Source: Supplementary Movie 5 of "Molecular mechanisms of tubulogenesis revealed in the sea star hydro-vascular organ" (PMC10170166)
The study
The authors use live imaging, drugs and gene knockouts in embryos and larvae of the sea star Patiria miniata to ask how the hydro-vascular organ forms. This organ starts as two bilateral tubes arising from mesodermal cells at the tip of the growing gut.

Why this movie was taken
It is one of a set tracking single nuclei in the same unperturbed larva; this one follows cells of the stalk, the anterior part of the tube close to the gut. Oocytes were injected with H2B-GFP mRNA, so nuclei appear white. Four nuclei were tracked by hand; coloured numbers (1 blue, 2 green, 3 red, 4 cyan) and lines mark their positions and paths. The larva was embedded in agarose at about 22 °C. Single panel, maximum projection of a spinning-disk z-stack (3 µm steps), one frame every 5 min, clock in hours:minutes from 00:00 to 41:25. The image's vertical axis is the anterior-posterior axis and its horizontal axis is left-right. Scale bar 20 µm.

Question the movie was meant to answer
How do the positions of individual stalk nuclei change over time along the anterior-posterior and left-right axes, if they change at all?

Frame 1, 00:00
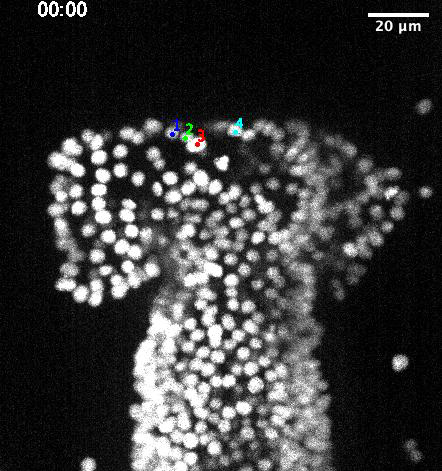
The sea star larva is building its hydro-vascular organ, two mesodermal tubes that arise left and right at the tip of the gut. The gut is the thick, densely nucleated column, and its anterior end has already broadened into two lobes curving back along its flanks, so outgrowth is under way. The lobes together span about 120 µm, against roughly 65 µm for the gut. Nuclei line the lobe margins in rows, consistent with epithelial walls around a cavity, although H2B-GFP marks only chromatin and cannot show membranes or lumen. Isolated nuclei outside the organ are probably mesenchyme cells in the blastocoel, or ectoderm.

In this species, tube growth is known to combine cell migration with mitosis in distinct zones, and FGF signalling is needed for proliferation. The stalk, the anterior part near the gut, could move with the growing tube, stretch and rearrange, or stay put while more posterior regions extend. Following single nuclei separates these possibilities.

The four tracked nuclei start along the anterior rim between the lobes: 1, 2 and 3 lie within about 10 µm of each other, and 4 sits roughly 13 µm beyond 3. These are starting positions only; one frame shows neither movement nor which tube each cell will join.

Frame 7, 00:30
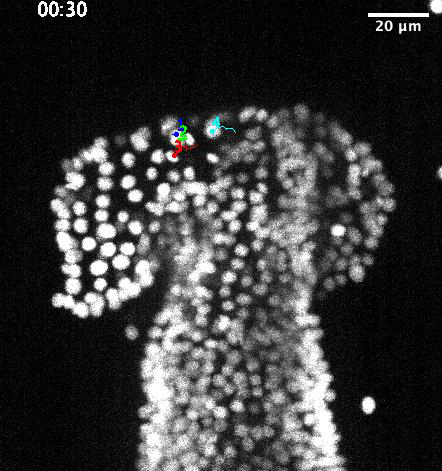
The anterior rim cells are shifting at unequal rates, bringing the tracked stalk nuclei together. Nuclei 3 and 4 move about 8 µm toward the lobe nearer nucleus 1, while nucleus 1 shifts only about 1 µm, so the gap between 1 and 4 shrinks from roughly 21 to 12 µm. Part of this is whole-larva movement: that lobe drops, the opposite one rises and the gut swings the other way, as in a tilt. In-plane rotation alone would preserve spacing, so either the cells are rearranging or the curved rim is also rolling in depth, which a projection would compress.

A cell between the rim and the gut tip divides: its compact chromatin separates into two bars about 9 µm apart by 00:15. Proliferation is therefore active near the stalk. An isolated cell beside the gut moves about 17 µm posteriorly, opposite to its side's tilt, supporting a migrating mesenchyme identity.

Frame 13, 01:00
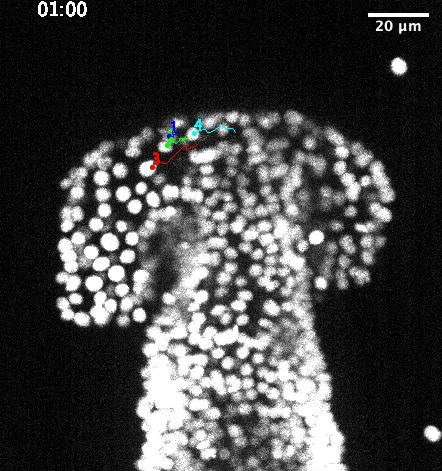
The stalk cells are spreading along the curved rim toward one lobe, no longer just bunching. Nucleus 3 leads, moving about 8.5 µm toward the lobe and posteriorly, mostly in the first 15 minutes; nuclei 4, 2 and 1 follow by about 6, 5 and 2.5 µm. Nucleus 4 therefore closes on 1 (about 12 to 8 µm) while 3 draws away from it (about 7 to 12 µm).

Neighbouring lobe cells keep their arrangement and shift together by about 3–5 µm, mainly posteriorly. That could account for nucleus 3's posterior movement, but not its sideways travel. This favours stalk cells sliding within or with the epithelium, though gut nuclei come into sharper view and a bright nucleus by the opposite lobe shifts the same way, so some body roll remains likely.

An isolated cell beside the gut moves about 23 µm, mainly away from it and mostly after 00:45, while the gut wall barely shifts, as expected of migratory mesenchyme.

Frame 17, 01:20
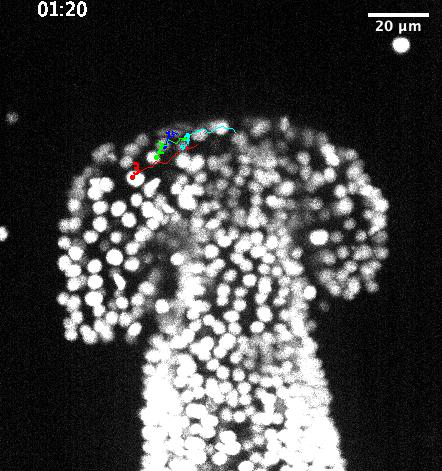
The stalk cells keep drifting posteriorly and toward the same lobe, but now mostly with the whole organ. The anterior rim and the tips of both lobes all move roughly 3–5 µm posteriorly, so most of the 3–5 µm posterior movement of nuclei 1–4 probably reflects shift or tilt of the larva. Sideways travel still differs: nucleus 1 moves about 1 µm, nuclei 2 and 4 nearly 4 µm, and nucleus 3's chromatin about 4 µm (its hand-placed mark jumps further). Nucleus 4 closes on 1, from about 8 to 6 µm, which supports modest rearrangement or rolling of the rim.

Cells near the stalk are also proliferating. A cell just behind nucleus 3, beside the gut, has probably divided: its chromatin resolves by 01:15 into two compact bars about 11 µm apart, a spacing expected of late anaphase. In the lobe, another nucleus has condensed into a narrow plate by 01:20, probably metaphase seen edge-on. Division could make neighbours shuffle locally, but whether it displaces the tracked cells is unclear.

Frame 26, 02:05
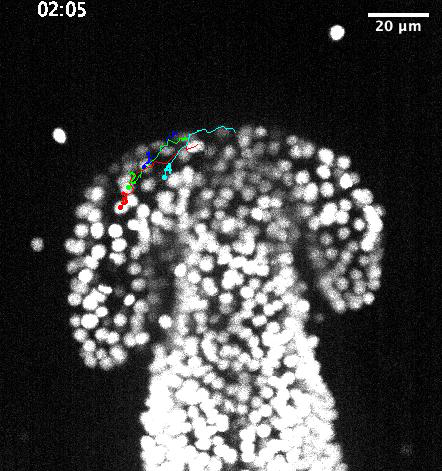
The stalk cells now run around the shoulder of the rim into one tube, outpacing the rest of the organ. Nuclei 1–4 move about 6–10 µm posteriorly, whereas nuclei beside the gut and the opposite lobe's tip shift only about 4 µm, roughly the whole-larva drift. The lobe receiving the cells extends about 8.5 µm at its tip, so the tube may be lengthening with its stalk, although roll could exaggerate this. Nuclei 1–4 also travel 4–9 µm laterally while that lobe's outer edge moves slightly inward, arguing against simple translation.

The neighbour relations change too: 2 closes on 3 (about 10 to 7 µm) but separates from 1 (about 4 to 8.5 µm). This leaves 3, 2 and 1 in a file, as expected if stalk cells slide past one another.

The condensed lobe nucleus was indeed in metaphase: its plate splits by 01:35 and the sister bars lie about 9 µm apart at 01:40. They separate mostly across the tube, so this division would not directly lengthen it.

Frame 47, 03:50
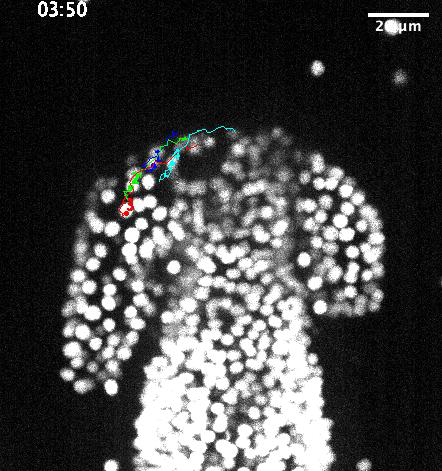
The stalk cells have largely stopped travelling, while the tube beyond them keeps lengthening. Nuclei 1–4 mostly jiggle in place, ending within roughly 2–5 µm of where they were at 02:05: 1, 2 and especially 4 edge back anteriorly, while 3 drifts slightly posteriorly. The 3-2-1 file persists, so the earlier run around the shoulder looks like a bout, or partly a body roll, rather than steady streaming.

The tube's tip meanwhile advances about 8 µm, mainly from 02:40 to 03:15, against about 2 µm for the opposite tube. Nucleus 3-to-tip distance grows from about 52 to 59 µm, so growth now lies mostly posterior to the tracked cells, probably through cell movement or rearrangement. Isolated cells near the tip make its exact edge uncertain.

The divided lobe cell's daughters round up as their chromatin decondenses, and appear to stay within the lobe. A nucleus-poor pocket opens between rim and gut tip after 03:00: perhaps lumen, perhaps a change in depth.

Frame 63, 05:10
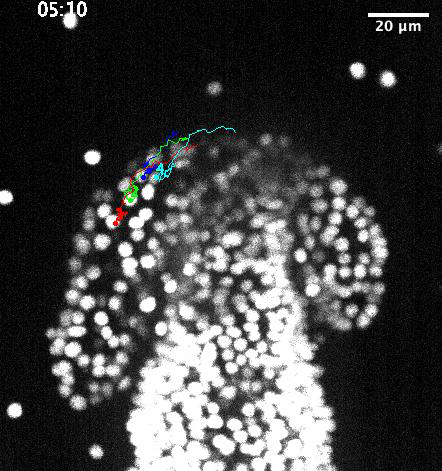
The stalk cells keep their order and ride with the organ rather than migrating through it. Nuclei 1–4 hold nearly still until about 04:30, then drift posteriorly and outward, ending roughly 3–7 µm away. A nucleus beside the gut, the anterior rim and both tube tips also move some 3–6 µm posteriorly, so most of this is shared shift or tilt. The 3-2-1 file persists.

Net lengthening beyond nucleus 3 pauses: its distance to the tube tip stays near 60 µm, while the distal tube swings outward by about 4–5 µm. Nuclei near both tips now ring a nucleus-poor centre, consistent with a lumen, but the dome nuclei dim at the same time, so a change in depth could contribute. The earlier pocket behind the rim loses its clear outline, which favours depth there too.

A cell touching the tip at 03:50 crosses beneath it and travels about 30 µm outward, as a mesenchyme cell would, so it was not part of the tube. Another bright cell appears between tube and gut by 04:45, probably also mesenchyme.

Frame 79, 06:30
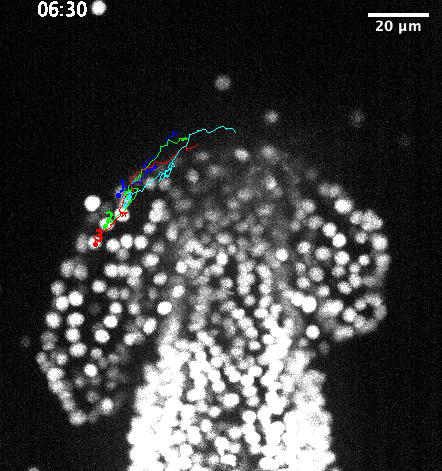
The stalk cells set off again around the shoulder of the rim, so movement comes in bouts: slow until about 05:35, then faster. Nuclei 1–4 travel about 9–13 µm, with 4's mark hard to place. Whole-organ drift covers much of the posterior part, since the opposite tube's shoulder shifts about 6 µm. It does not cover their 7–10 µm outward travel, while the tube's outer edge bulges out only about 3 µm. Neighbours on the gut side of 3 move similarly, suggesting a collectively shifting epithelial sheet, though body roll could add to this.

Nucleus 2 closes on 3 (about 9 to 6.5 µm) and draws away from 1, so the 3-2-1 file persists but spacing changes. The tip advances only about 5 µm, leaving the 3-to-tip distance near 58 µm: cells are feeding into the tube without net distal lengthening.

From about 06:05 the opposite tube's outer wall indents, and nuclei beyond the indentation ring a dark centre by 06:30, probably a fold or bulge of the wall around lumen.

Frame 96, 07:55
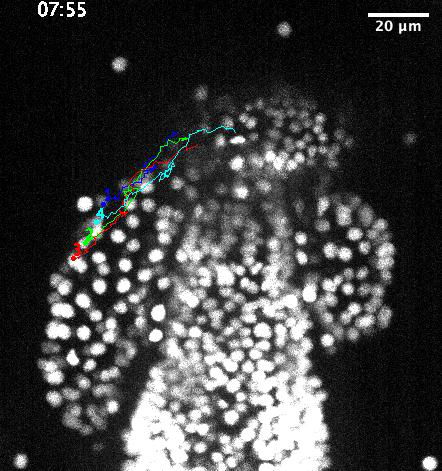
The stalk cells keep moving along the shoulder into the tube, now as a clear 3-2-4-1 file: nucleus 4 sits between 2 and 1. Nuclei 1–3 travel about 6–9 µm outward and posteriorly, mostly after 06:45; 4 moves about 11 µm, though its start is uncertain. The tube's outer edge and the opposite tube barely shift posteriorly, so shared translation cannot explain this. The gap from 1 to 2 widens (about 11 to 14 µm) while 2–3 stays near 6.5 µm, suggesting that the file stretches as 4 fits in. The tip advances only about 4 µm, so nucleus 3-to-tip distance holds near 57 µm.

From about 07:00, small, crowded nuclei appear anterior to the gut, covering some 43 µm by 07:55. That is too fast for proliferation, so an existing epithelium, probably oral ectoderm, enters the imaged volume. Tilt could do this, but a second larva in the study shows a similar crowded sheet at a similar stage (Supplementary Movie 8), so growth of the mouth region is at least as likely. A condensed bar beside them is probably a metaphase plate.

The opposite tube's indentation deepens to about 7 µm at 07:25 and becomes shallower by 07:55, so the fold comes and goes rather than splitting the tube.

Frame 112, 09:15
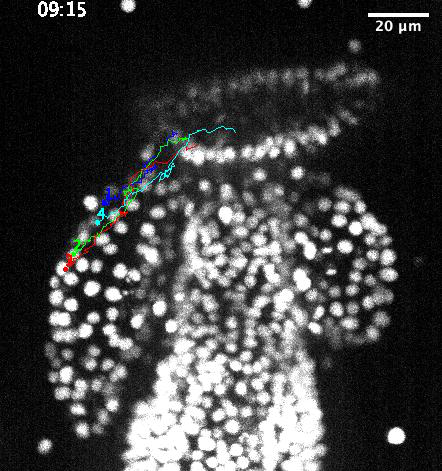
The stalk file is stretching between its leading and trailing cells. Nuclei 3 and 2 advance about 5 and 6 µm outward and posteriorly, nearly all before 08:50, while 4 and 1 end within about 1 µm of where they started. The 2–4 gap therefore widens from about 7 to 13 µm. Rigid drift cannot do this, especially as the tube's outer edge shifts slightly inward; local rearrangement or stretching probably can, though curvature in depth may contribute. The tip barely advances, and its distance to nucleus 3 shortens slightly, to about 56 µm.

Both tubes are proliferating. Near the receiving tube's distal end, irregular condensed chromatin splits by 08:10 and separates mostly across the tube by 08:20. In the opposite tube, two compact bars about 7 µm apart at 09:15 suggest anaphase aligned along it.

The receiving tube is probably also losing a cell. On its gut-facing half, an irregular compact nucleus at 08:45 breaks from about 09:00 into several specks, each far smaller than a nucleus, scattered over some 7 µm. No pair of daughter nuclei forms, so apoptosis is likelier than division.

The anterior ectoderm-like patch becomes two nuclear rows around a sparse centre, probably the walls of the forming mouth cavity; a second larva shows the same change (Supplementary Movie 8), so tilt need not explain it.

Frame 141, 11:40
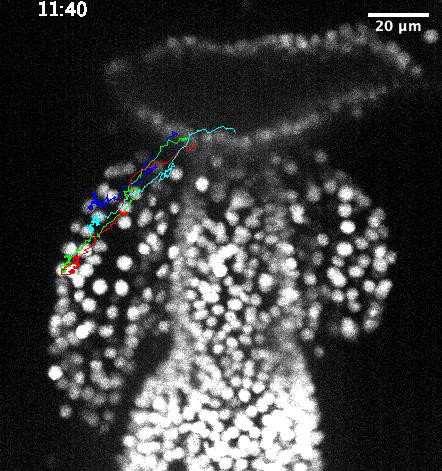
The stalk file has slowed, and its cells are repositioning locally rather than feeding further into the tube. Nucleus 1 drifts steadily outward by about 5 µm as the tube's anterior shoulder rounds outward around it, so this looks like the wall bulging. Nucleus 4 moves only about 3 µm. Nucleus 2 advances roughly 5–6 µm, mainly posteriorly, and draws level with 3, which edges about 2–3 µm inward. The 2 and 3 marks end about 3 µm apart, less than a nuclear diameter, so these cells probably overlap in depth. The 2–4 gap still widens, from about 13 to 16 µm, so the stalk is probably still stretching or rearranging.

Neither tube tip advances, so net elongation pauses. The chromatin specks on the tube's gut-facing half fade by about 10:00, as expected if a dead cell's remains are being cleared. An elongated isolated cell outside the tube at 10:30 reaches its distal surface by about 11:00, probably migrating mesenchyme.

The anterior epithelium opens into a ring of nuclei, widening from about 78 to 100 µm around an empty centre. This could be progressively deeper sections through a dome, or a growing mouth cavity; the same widening ring in a second larva (Supplementary Movie 8) favours growth, at least in part.

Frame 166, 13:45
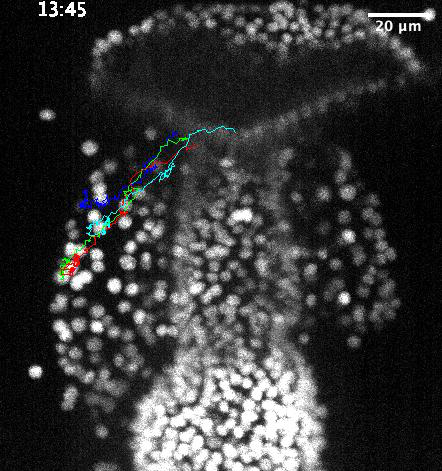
The stalk cells have essentially settled. Nuclei 1–3 end within about 3 µm of their earlier positions, with 1 edging outward and 2 and 3 still overlapping at the outer wall. Nucleus 4 wanders in a small loop with little net progress, although its endpoint is hard to place. The bouts of travel have given way to local jiggling within the wall.

The rest of the tube is not frozen. Two nuclei on its broad face move about 2–5 µm toward the gut, mostly between 12:00 and 12:40, and their gap shrinks from roughly 7 to 5 µm. Local rearrangement could explain this, as could a curved wall rolling in depth.

The tube shows no clear elongation. A bright cell on its distal outer edge comes away, standing about 6 µm clear by 13:45, probably a mesenchyme cell leaving the surface.

The anterior epithelium's far wall becomes crowded with nuclei while its near wall, the opposite tube and mid-gut dim. Tilt would do this, but the far wall also fills with nuclei in a second larva (Supplementary Movie 8), so growth of the oral region may contribute.

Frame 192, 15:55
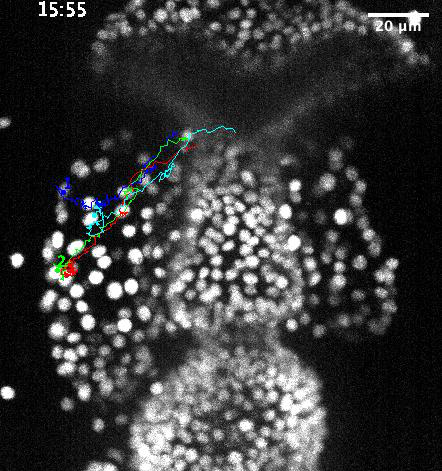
The trailing stalk cells have been carried outward and back toward the anterior end as the tube's shoulder bulges, while the leading ones stay put. Nucleus 1 creeps outward until about 15:10, jumps, then partly settles back, ending about 7–8 µm outward and anterior. Nucleus 4 ends several micrometres away, mainly anteriorly. Nuclei 2 and 3 stay within about 3 µm, so both 1 and 4 lie 2–3 µm farther from 2. The outer wall beside and just beyond the file also shifts outward by about 3–6 µm, which favours movement of the wall over migration by nucleus 1. Lumen pressure, contraction elsewhere or body roll could each push it out; one side of the tube alone cannot show that it widens. The tip does not clearly advance.

A narrow chromatin bar in the distal tube at 14:50 is probably a metaphase plate. The cell that left the distal edge travels another 11 µm or so away, supporting a mesenchyme identity.

The gut now shows a neck between its anterior part and the broader posterior part. Surface nuclei brighten on one and dim on the other, so changing depth may help reveal the boundary. A second larva develops a similar neck (Supplementary Movie 8), so the gut may also be constricting into oesophagus and stomach.

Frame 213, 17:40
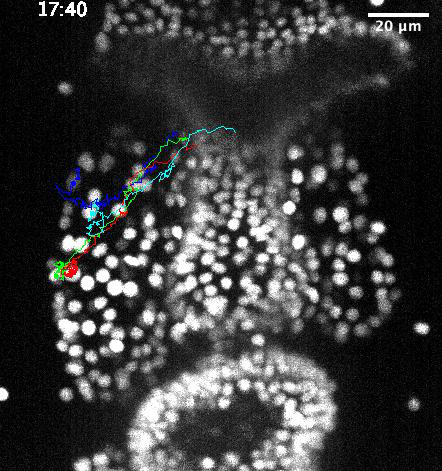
The stalk file stays settled, with only its trailing end shifting. Nuclei 2 and 3 remain within about 2 µm of where they were at the outer wall, and 4 moves no more than about 2 µm. Nucleus 1 drifts some 4–5 µm inward and anteriorly, so the 1–2 gap reaches about 31 µm, though a pair of nuclei on the tube's broad face barely moves. This fits slow local stretching, or curvature changing in depth, more than migration.

The tube is not elongating: its tip retreats about 3 µm and its distal outer wall moves inward by about 4 µm. The shoulder's bulge recedes too, so it was transient or partly body roll.

The posterior gut shows itself as a hollow chamber, probably the stomach. Its face nuclei fade after 16:30, leaving a thick nucleated wall around a dark lumen, while its outline changes little. An unchanged outline suits imaging that now reaches an existing lumen, but the stomach of a second larva opens in the same way (Supplementary Movie 8), so a lumen enlarging as the gut wall reorganises is also possible.

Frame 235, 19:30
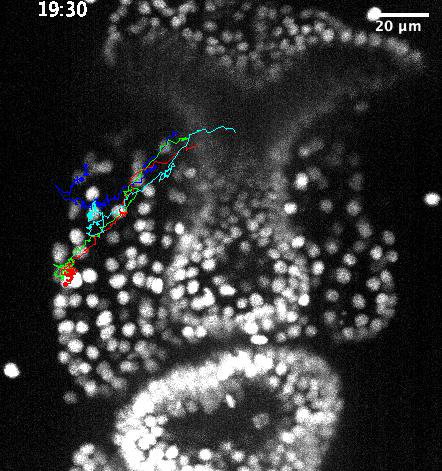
The stalk cells keep holding their place, so the file remains settled. Nucleus 4 jiggles within about 2 µm and 2 moves little, while 3's mark slips roughly 4 µm posteriorly along the outer wall. Nucleus 1 creeps a little farther anteriorly and toward the gut, although its endpoint is hard to place, so the file's ends stay about as far apart as they have been. The tube tip does not advance.

Proliferation continues in the tube itself. On the broad face between the tracked cells and the gut, a condensed bar has probably divided, with two compact masses about 7–8 µm apart by 18:00 that then round up as separate nuclei. They separate mostly along the tube, unlike the earlier crosswise divisions, so this one could add cells along its length.

The anterior gut now appears hollow: its face nuclei fade from about 18:55, leaving nucleated walls around a dark centre. As with the stomach, this could be deeper sectioning of an existing lumen or real opening of the cavity; H2B-GFP in a projection cannot separate them. A bright chromatin bar at the stomach's lumen is probably a mitotic cell at the apical surface.

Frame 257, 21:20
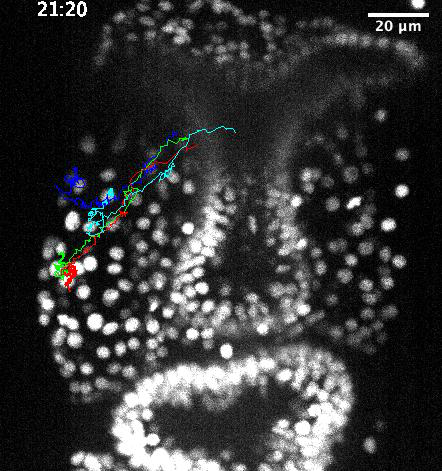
The stalk cells stay in the same neighbourhood but loosen locally rather than resuming travel. Nucleus 1 returns about 4–6 µm, mainly outward, and the 1–2 gap shortens from about 32 to 29 µm, so slow stretching of the file is not sustained. Nucleus 4 moves roughly 7 µm anteriorly and toward the gut; 2 appears to edge about 4–5 µm, partly anteriorly, while 3 stays within a few micrometres. These mixed directions argue against directed streaming and fit shuffling in a flexible wall, plus some rolling in depth.

Posterior to the file, the tube's outer wall bulges about 4–5 µm outward, mostly after 20:45, without the tip advancing. Earlier bulges reversed, so this need not be growth.

Proliferation probably continues in both tubes: narrow condensed chromatin appears in the tracked tube at 19:50 and in the opposite one at 21:20, suggesting metaphase plates.

The anterior gut's dark centre lengthens anteriorly between two nucleated walls, either because deeper sections reach an existing lumen or because the oesophagus is opening. A bright cell in the cleft between gut and stomach is probably mesenchyme.

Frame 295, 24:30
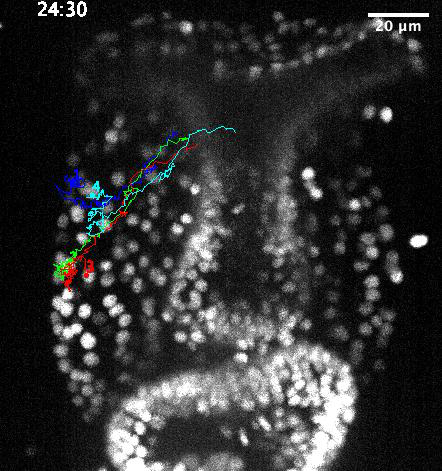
The stalk cells remain local but loosen further, while the tube beyond them changes its appearance more than its length. Nucleus 3 leaves the outer wall after 22:25: it edges anteriorly and toward the gut, then turns posteriorly by 24:00, ending roughly 6–7 µm inward. Nucleus 2 barely moves until 23:25 and is hard to place afterwards, so the long-overlapping pair has probably come apart in the plane. Nucleus 4 ends about 5 µm outward and 1 hardly shifts. Such mixed moves fit shuffling, though 3 could be rolling inward with a curved wall.

Nuclei appear about 6–8 µm beyond the former end of both tubes while the front of the stomach barely moves. They are much dimmer than the nuclei that marked the tip before, so deeper cells coming into view are as likely as elongation. The tracked tube's outer wall retreats about 4 µm, so the earlier bulge was transient. Its distal face nuclei thin out, leaving two nuclear columns around a darker centre, as expected of walls around lumen; deeper sectioning could also make it look narrower.

Compact chromatin bars beside the stomach lumen are probably apical mitoses.

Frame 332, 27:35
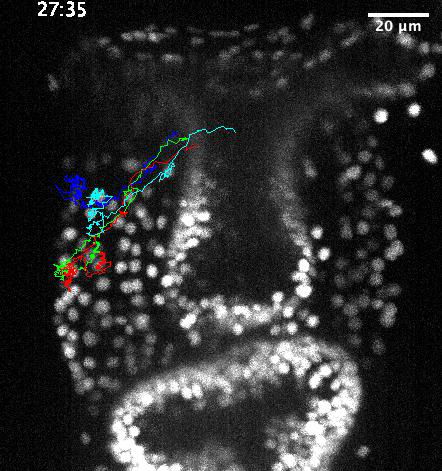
The leading stalk cells now turn inward one after the other, from the tube's outer wall toward its gut-facing side. Nucleus 3 drifts about 7–8 µm toward the gut by 26:00, then comes part of the way back. Nucleus 2 edges inward by about 3 µm by 25:35, pauses, then moves faster after 26:15, ending some 8–9 µm inward and anterior, only about 4 µm from 3. Their separation was therefore temporary. Other nuclei still line the outer wall, which moves inward only about 2 µm, so local rearrangement or cells rolling round the curved wall is likelier than the whole tube shifting. Nuclei 1 and 4 end within about 4 µm of their start.

Neither tip advances, and both look slightly shorter, so there is no sustained elongation.

The anterior gut's lumen comes into clear view by 25:00 and flares toward the anterior epithelium, probably oesophagus meeting mouth. Deeper sectioning, opening of the passage, or both could expose it. A thin chromatin bar at the stomach lumen at 27:05 is probably another apical mitosis.

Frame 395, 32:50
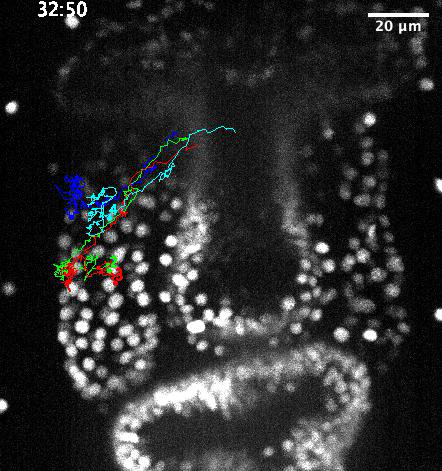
The stalk cells stay in the tube's anterior part but shift gradually, with the leading pair crossing its broad face together. Nuclei 2 and 3 drift toward the gut, more clearly after 30:10, ending about 8 µm inward and posterior while staying only 3–4 µm apart. Nuclei along the outer wall hold position, so this continues the earlier inward turn rather than shifting the whole tube. Nucleus 1 moves about 9 µm posteriorly by 31:05; 4 first loops anteriorly and gutward, then returns posteriorly. The gut's blind-looking end also shifts about 4 µm posteriorly, so shared drift or roll contributes alongside probable local rearrangement.

The tube's distal end becomes a clearly outlined, rounded cap of evenly spaced nuclei, but does not clearly advance. Its nuclei brighten while the anterior epithelium fades, so changing depth, not a burst of proliferation, probably reveals them. Bright isolated cells now lie outside both tubes, probably migratory mesenchyme.

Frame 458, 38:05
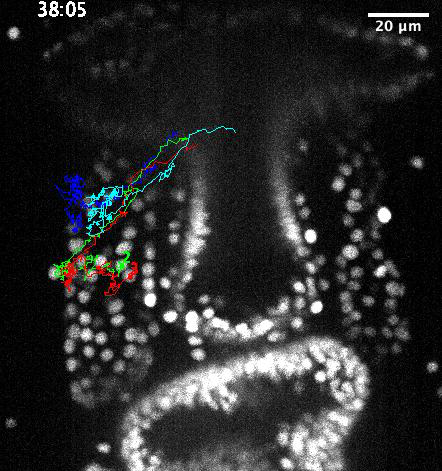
The leading stalk cells continue across the tube's broad face toward the gut, but by a meandering route. Nucleus 3 first drops about 5 µm posteriorly by 33:40 and hovers there, then moves anteriorly and gutward between about 36:20 and 37:10, ending only some 4–6 µm from its start. Nucleus 2 creeps about 3–5 µm the same way, so the pair separates briefly before closing again. The trailing cells diverge instead: 1 settles about 4 µm posteriorly, while 4 swings about 10 µm anteriorly by 37:10 and then gives some of it back, ending roughly 5–7 µm farther anterior. Nucleus 4's chromatin is faint here, so its path is the least certain. These opposite directions fit slow shuffling in a flexible wall better than shared drift or directed streaming.

The tracked tube's tip advances at most 2–3 µm and dims, so there is little firm evidence of elongation. Its gut-facing nuclei now form a single file, as expected of a wall seen nearly edge-on. The gut walls sharpen around their lumens too, so deeper sectioning probably contributes. Bright cells between oesophagus and stomach are probably mesenchyme.

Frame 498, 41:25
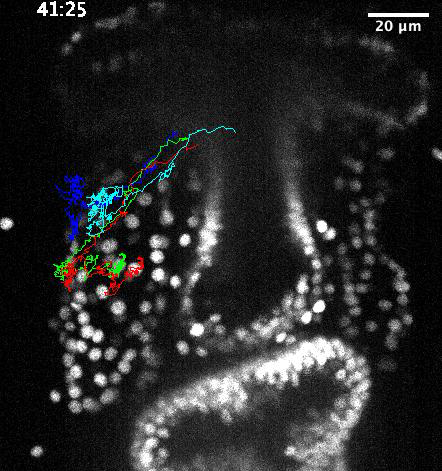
The stalk cells end the movie holding station. Nucleus 2 barely moves and 4 keeps milling within its earlier patch, while 1 drifts about 2–3 µm posteriorly and 3 about 2–3 µm anteriorly and gutward. The oesophagus walls shift some 4 µm away from this tube, so part of 3's sideways movement could be shared body roll.

The distal tube gains no clear length: its tip ends perhaps 2 µm farther on and mainly brightens, and the straight gut-facing file breaks up, as expected if depth changes again. A much brighter, oval nucleus lies over its gut-facing side from 38:35 to 38:45 and is gone at 38:50, leaving the tube's own nuclei as they were, so it is probably a mesenchyme cell passing across rather than a dividing tube cell.

Over the whole recording, each stalk cell ends roughly 45–50 µm from its start, 1–3 at least as far posteriorly as laterally, 4 mostly laterally. Most of that came in the first nine hours. Stalk cells thus entered the tube early, then shuffled locally, probably within a flexible epithelium rather than streaming steadily.

